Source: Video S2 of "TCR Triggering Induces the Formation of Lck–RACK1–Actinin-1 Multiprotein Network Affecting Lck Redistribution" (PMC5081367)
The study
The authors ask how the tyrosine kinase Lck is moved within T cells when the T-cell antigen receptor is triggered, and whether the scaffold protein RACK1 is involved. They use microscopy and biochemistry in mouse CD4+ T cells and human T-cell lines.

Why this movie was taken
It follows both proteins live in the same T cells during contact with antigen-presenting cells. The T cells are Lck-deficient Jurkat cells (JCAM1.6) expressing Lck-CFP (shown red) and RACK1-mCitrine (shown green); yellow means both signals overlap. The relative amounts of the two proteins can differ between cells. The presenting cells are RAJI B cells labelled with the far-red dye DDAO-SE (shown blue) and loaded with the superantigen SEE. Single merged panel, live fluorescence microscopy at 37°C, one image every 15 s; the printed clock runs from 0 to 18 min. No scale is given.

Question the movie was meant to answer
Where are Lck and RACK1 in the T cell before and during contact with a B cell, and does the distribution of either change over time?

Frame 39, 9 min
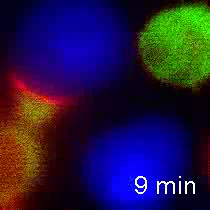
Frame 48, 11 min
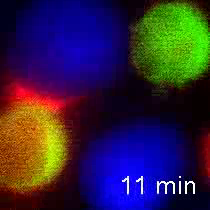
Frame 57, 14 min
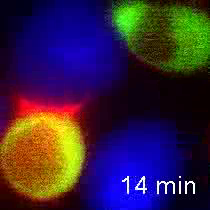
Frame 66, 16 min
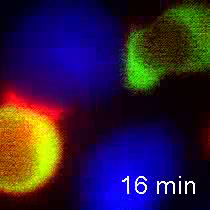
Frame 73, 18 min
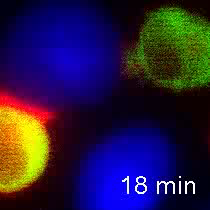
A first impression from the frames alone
The Lck cap behaves like a deep RACK1-excluding compartment with tapered ends, not a simple membrane line. Seen: the T cell body stays round instead of flattening on the Raji cell. The cap fills the space between them like a meniscus, with pointed ends along the Raji surface, and moves with the body for about 7 min. Established: dense actin networks can exclude ribosomes and large organelles, and much RACK1 is ribosome-bound. Inference: the cap may be a folded, actin-rich lamella full of Lck-bearing membrane. Alternatively, it may be T cell membrane partly pinched off or transferred onto the Raji cell.

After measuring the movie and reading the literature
Lck-rich, RACK1-poor wedge persists beneath B cell
In one filmed T cell, after RACK1 withdraws from the contact, a wedge about two micrometres deep in the image, bright for Lck and low in RACK1, stays between the rounded cell and the B cell and follows the T cell's movement.

Missing tests first. No z-sections, actin, ribosome, free-cytosol or membrane marker exist, and the cells were not pulled apart. So neither the cap's true depth nor its cause can be settled, and everything below concerns one T cell.

Seen. In 26 of 26 frames 48-73 the Lck edge lies 11.5-15 px (about 2 µm) beyond the RACK1 edge at the contact. In 17 of 17 frames 57-73, where the outline fit is stable, that gap exceeds the gap at the cell's free edge by 8.6-13.0 px. Channel shift alone is therefore a poor explanation. RACK1 is low in the cap core, though not zero, and the core was chosen for low RACK1. The right end is pointed, and follows the T cell body more than the Raji cell (frame-to-frame r 0.74 against 0.18). It is not rigidly fixed: it ends up about 6 px beyond the body edge after starting 2 px inside it.

Against a deep compartment. The half-max gap is already 9.5-14 px when the cap looks like a thin line (frames 36-43). The red edge is broader at the cap than at the free edge in 15 of 17 frames, as a tilted membrane sheet would give. Another blur measure shows no broadening relative to the thin-line stage, but red is near saturation. Steady thickening is not supported. The body is also somewhat flattened beneath the cap.

Reading. RACK1 first fills the contact, then a dim RACK1 neck retracts and the body rounds, while Lck stays at the Raji face. A cytoplasm-poor foot of T-cell membrane is slightly favoured (about 0.5) over a single tilted sheet with blur (about 0.4). Membrane left on the Raji cell fits poorly (about 0.05). Exclusion of ribosome-bound RACK1 by actin is untested.

Repetition. The second T cell's foot exceeds its body in R/G in 2 of 12 frames, from a faint signal. Video S1 lacks Lck, and Fig 3A shows no clear gap after RACK1 leaves.

Print. The source paper reports RACK1 leaving and Lck staying at least 7-8 min, and Fig 3D shows the wedge. The nearest outside paper opened, PMC4523204, describes folded contacts with deep actin, but earlier and with Lck assigned to the centre. What remains new is a measured width, shape and motion in one cell: a modest lead.

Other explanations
1. Single tilted or curved membrane sheet plus widefield blur, about 0.4. For: red edge broader than at the free edge in 15 of 17 frames; gap of 9.5-14 px already in the thin-line stage; body seen to change focus; no z-stack. Against: 50-90% edge not broader than in the thin-line stage, though clipping weakens this.

2. Membrane pinched off or transferred to the Raji cell, about 0.05. Against: frame-to-frame motion follows the T cell (0.74) over the Raji cell (0.18). For: the end lags the body by several px late on, so partial pinning is possible. That no red is left behind is by eye only, and the left end is out of view.

3. Codec, display or bleed-through artefact, about 0.05. For: clipping and 8-px blocks. Against: the free edge lacks the wide gap; the wedge is visible in all six Fig 3D panels at 12-17 min, although that is the same recording.

4. Dense actin excluding ribosome-bound RACK1: a sub-case of the foot, about 0.1. Against: RACK1 filled the contact first, and deep lamellal actin is described as early (1-2 min).

5. Round body is a second T cell: unlikely. A RACK1 neck is seen through frames 38-45.

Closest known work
PMC5081367 (source, opened): nearest; the same cell and the same RACK1-Lck separation. Left as new: only the measured width, shape and motion of the RACK1-poor zone, in 1 cell.

PMC4523204 (opened): nearest outside paper. T:APC interfaces are folded by electron tomography, with F-actin above background 1-2 µm into the T cell. Same: folded contact and similar depth scale. Differs: strongest at 1-2 min and reduced at 2-5 min; Lck is assigned to the interface centre; the passages read do not mention RACK1 or ribosomes.

PMC3936284 (opened): interdigitated killer-cell contacts, early or with Zap70 inhibited. Differs: Lck does not cluster there when Zap70 is inhibited.

PMC4448150 (opened): actin projections, then central actin loss within about a minute; this does not favour a late actin-rich cap.

PMC2806835 (abstract only): membrane transfer from APC to lymphocytes, the opposite direction.

PMC13300571 (abstract only): ribosome-bound RACK1 can enrich near membranes in HAP1 cells, a caution against the exclusion idea.

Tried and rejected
My earlier statement that the cap thickens 1.5-fold is withdrawn: frames 44-45 (12.5-14 px) break the trend, the half-max gap hardly changes, and the band's mid-thickness does not grow after frame 43. Pure-red area growth (45k at frame 38 to about 160k at frame 50) is inflated by clipping and brightening. The first, looser threshold took in halo. Circle-based gaps for frames 46-56 rejected for unstable fits. 75% peak width failed where cap and body merge, and green at the red peak (12-174) is unusable because the clipped peak often falls in the body. Blur tests disagree, so tilt is not rejected. The free-edge control argues against channel shift but does not remove extra haze between two cells. Second-cell R/G was not background-corrected and its pad shrank from 613 to 391 px.

